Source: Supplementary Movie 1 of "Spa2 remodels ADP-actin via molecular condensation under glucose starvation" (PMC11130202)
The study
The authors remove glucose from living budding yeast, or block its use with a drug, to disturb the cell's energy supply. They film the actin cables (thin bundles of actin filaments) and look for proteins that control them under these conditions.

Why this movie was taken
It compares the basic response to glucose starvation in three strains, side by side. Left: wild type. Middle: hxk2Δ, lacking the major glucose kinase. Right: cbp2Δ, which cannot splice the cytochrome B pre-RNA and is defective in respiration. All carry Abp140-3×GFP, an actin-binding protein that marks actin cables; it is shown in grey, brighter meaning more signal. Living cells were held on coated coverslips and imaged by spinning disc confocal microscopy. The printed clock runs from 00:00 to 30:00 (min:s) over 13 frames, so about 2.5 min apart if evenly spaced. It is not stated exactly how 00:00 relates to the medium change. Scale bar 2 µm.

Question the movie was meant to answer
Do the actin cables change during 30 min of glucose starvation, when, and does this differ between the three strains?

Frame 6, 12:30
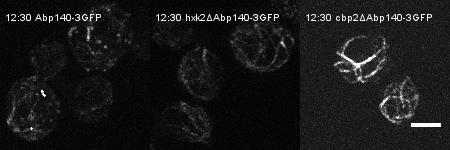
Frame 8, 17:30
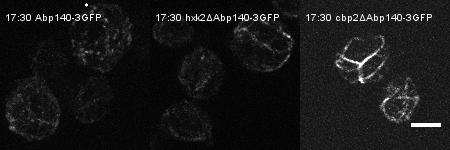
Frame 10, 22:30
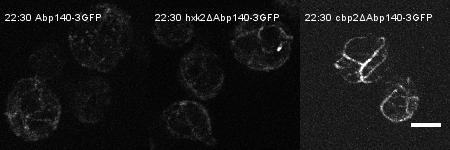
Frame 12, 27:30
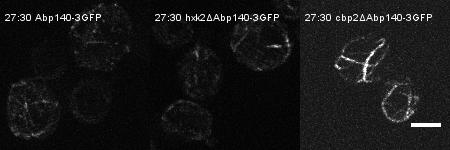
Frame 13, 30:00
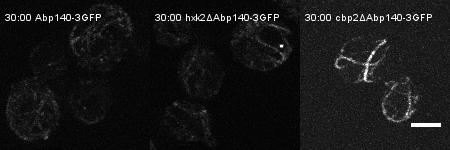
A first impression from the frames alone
Cable junction behaves like a tension-balanced vertex: V, then open Y, then a nearly straight main cable with a side arm. In the frames two thick cables meet at a V (12:30), open into a Y with wide, roughly similar angles (17:30-20:00). The stem and one arm then straighten into one line as the stem brightens, with the other arm joining from the side (25:00-30:00). Established: junctions between lines under tension settle at angles set by relative tension, and zippering by crosslinkers can supply such tension without ATP. Inference: the angle change reports a change in relative tension or adhesion as the stem thickens. The Y may be a passive, foam-like coarsening of a stalled network rather than residual motor-driven remodelling. This would be a route by which an energy-poor cell builds thick cables without assembling new filaments. Only one cell, in projection or a single plane, shows it.

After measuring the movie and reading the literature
Starved yeast: one actin-cable junction slides and rearranges
In one starved yeast cell that cannot respire, the meeting point of three thick actin cables moved about 0.7 µm in 17.5 minutes and went from a V to a Y to a T while one branch faded and another brightened, but the movie cannot show whether tension caused it.

The cause cannot be tested here: this is one junction in one of two cbp2Δ cells, seen every 2.5 min and probably in projection. Tension needs laser cutting, re-routing needs marked filaments, and depth needs 3D data. Two supports I first used failed a recheck.

What is seen holds up. cbp2Δ yeast cannot respire and keeps thick actin cables when glucose is removed. In the larger cell two bright arms form a V over a faint double stem at 12:30. The angles are near 120 degrees at 15:00-17:30; by 30:00 right arm and stem lie almost in line (164 degrees), with the left arm joining from the side. The vertex shifts about 0.7 µm, one large step and then smaller ones; perhaps a quarter could be drift. The left arm goes from 3.6 times as bright as the stem to 0.28 times. Uniform dimming cannot do that.

Several results limit the reading. With fixed ends, vertex position alone predicts the angles, so they are not an independent tension gauge. Early on the stem is too dim for the tension share implied if tension follows thickness, and changes in brightness and implied tension hardly correlate for left arm and stem, though they do for the right arm (0.67). The three lines miss a common point in three frames, and late on the left arm seems to cross the stem. Cable length falls, but frame 3 simply dimmed would lose more; after scaling, the loss is about a fifth and mostly early. Left+stem brightness is steady only before correction for the fading cell. So neither coarsening nor transfer of a fixed amount of actin is shown.

My preferred account, at 0.4, is that zippering or strand re-routing switches the main path from left-right to stem-right. Independent loss and growth, or cables overlapping in depth, remain serious rivals. Spa2 is a plausible agent: purified Spa2(1-535) merges Y-junctions of ADP-actin bundles in one of four panels, and five-minute starvation bundling needs Spa2 but not Sac6, Tpm1 or Myo2 function. None of this was tested at the junction.

The paper shows sustained bundling in cbp2Δ (Fig. 1, Supplementary Fig. 1) and suggests capillary crosslinking, but I found no junction measurement in the parts read. Sliding vertices under adhesion and tension are known from axons (PMC5478281). What is left as new is a single measured example.

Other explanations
1. Tension-balanced vertex (the reader's reading): about 0.15. For: near-120 degrees in f7-8; in f10-13 implied tension shares resemble brightness shares (f12 0.19/0.41/0.40 against 0.14/0.39/0.47). Against: at f5-6 the stem would carry 0.36 of the tension with 0.06-0.12 of the brightness; frame-to-frame changes correlate only 0.09 (left) and 0.11 (stem), though 0.67 (right); with fixed ends the vertex position alone reproduces the angles (f13 predicted 101/93/166, measured 106/89/164), so they carry little extra information. This does not exclude tension, since tension need not follow thickness.
2. Separate loss of the left arm and new assembly or thickening of the stem: about 0.25. For: left+stem is not conserved after correction for dimming; the paper reports extra cable production on starvation, still about 2-fold total signal at 30 min in cbp2Δ (Supplementary Fig. 1a). Against: none direct.
3. Projection of cables at different depths, sliding over each other: about 0.25 for f11-13. The paper's stills are maximum projections of 7.5 µm stacks; the movie is presumably so too. Non-concurrent lines in f9, f10, f13 and the apparent crossing support it. The stem's brightening does not need a real junction either.
4. Residual motors: about 0.1, untested here; myo2-66 still bundles at 5 min, Myo1 not examined in what I read.
5. Drift, display change or repeated frames as the whole cause: about 0.03. Background steady near 30, all frames differ; ratio reversal cannot come from dimming. Bending stiffness, which makes the thickest path the straightest, is compatible with 1-3 and with the best account. The rivals overlap and are not exclusive.

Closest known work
Nearest in physics, opened: PMC5478281 (axon zippering). Same: three-way vertices slide, adhesion competes with tension, network coarsens, explicit force balance. Differs: axons, many vertices, forces measured. Nearest in system, opened: PMC11130202 (source): same cells and bundling, proposed crosslink/capillary mechanism, in vitro junction merging in Movie 16; no junction geometry in cells in the parts read. Opened: PMC13308056 (preprint), condensates snap microtubules into parallel bundles by capillary forces in vitro. Opened: PMC5349148, live glucose-starved yeast keep Abp140 cables and rho0 cells show clustered bundles; no junctions in passages read. Abstract only: PMC8319318 (anillin contracts actin rings without myosin), PMC6341221 (CaMKII-actin bundles and junctions). Xu and Bretscher 2014 was seen only as a citation. Left as new: one measured V-Y-T sequence with reversal of branch dominance in one living starved yeast cell.

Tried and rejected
Free vertex fit (arms collapsed). Bounded vertex fit (left arm misplaced late). Path tracing (biased towards 120 degrees, trend agrees). Two-strand zipper (fails brightness addition at f9). Brightness-tension correlation as evidence (shared trend). Outer cable as clean donor. Rejected on the recheck: halving of cable length as coarsening, because dimming alone would produce more loss; conservation of left+stem brightness, because it depends on not correcting for dimming. Constant ridge brightness as evidence of unchanged thickness is dropped too, since a fixed threshold selects bright pixels. A second example in Movies 3, 6 and the small cell was sought and not found.

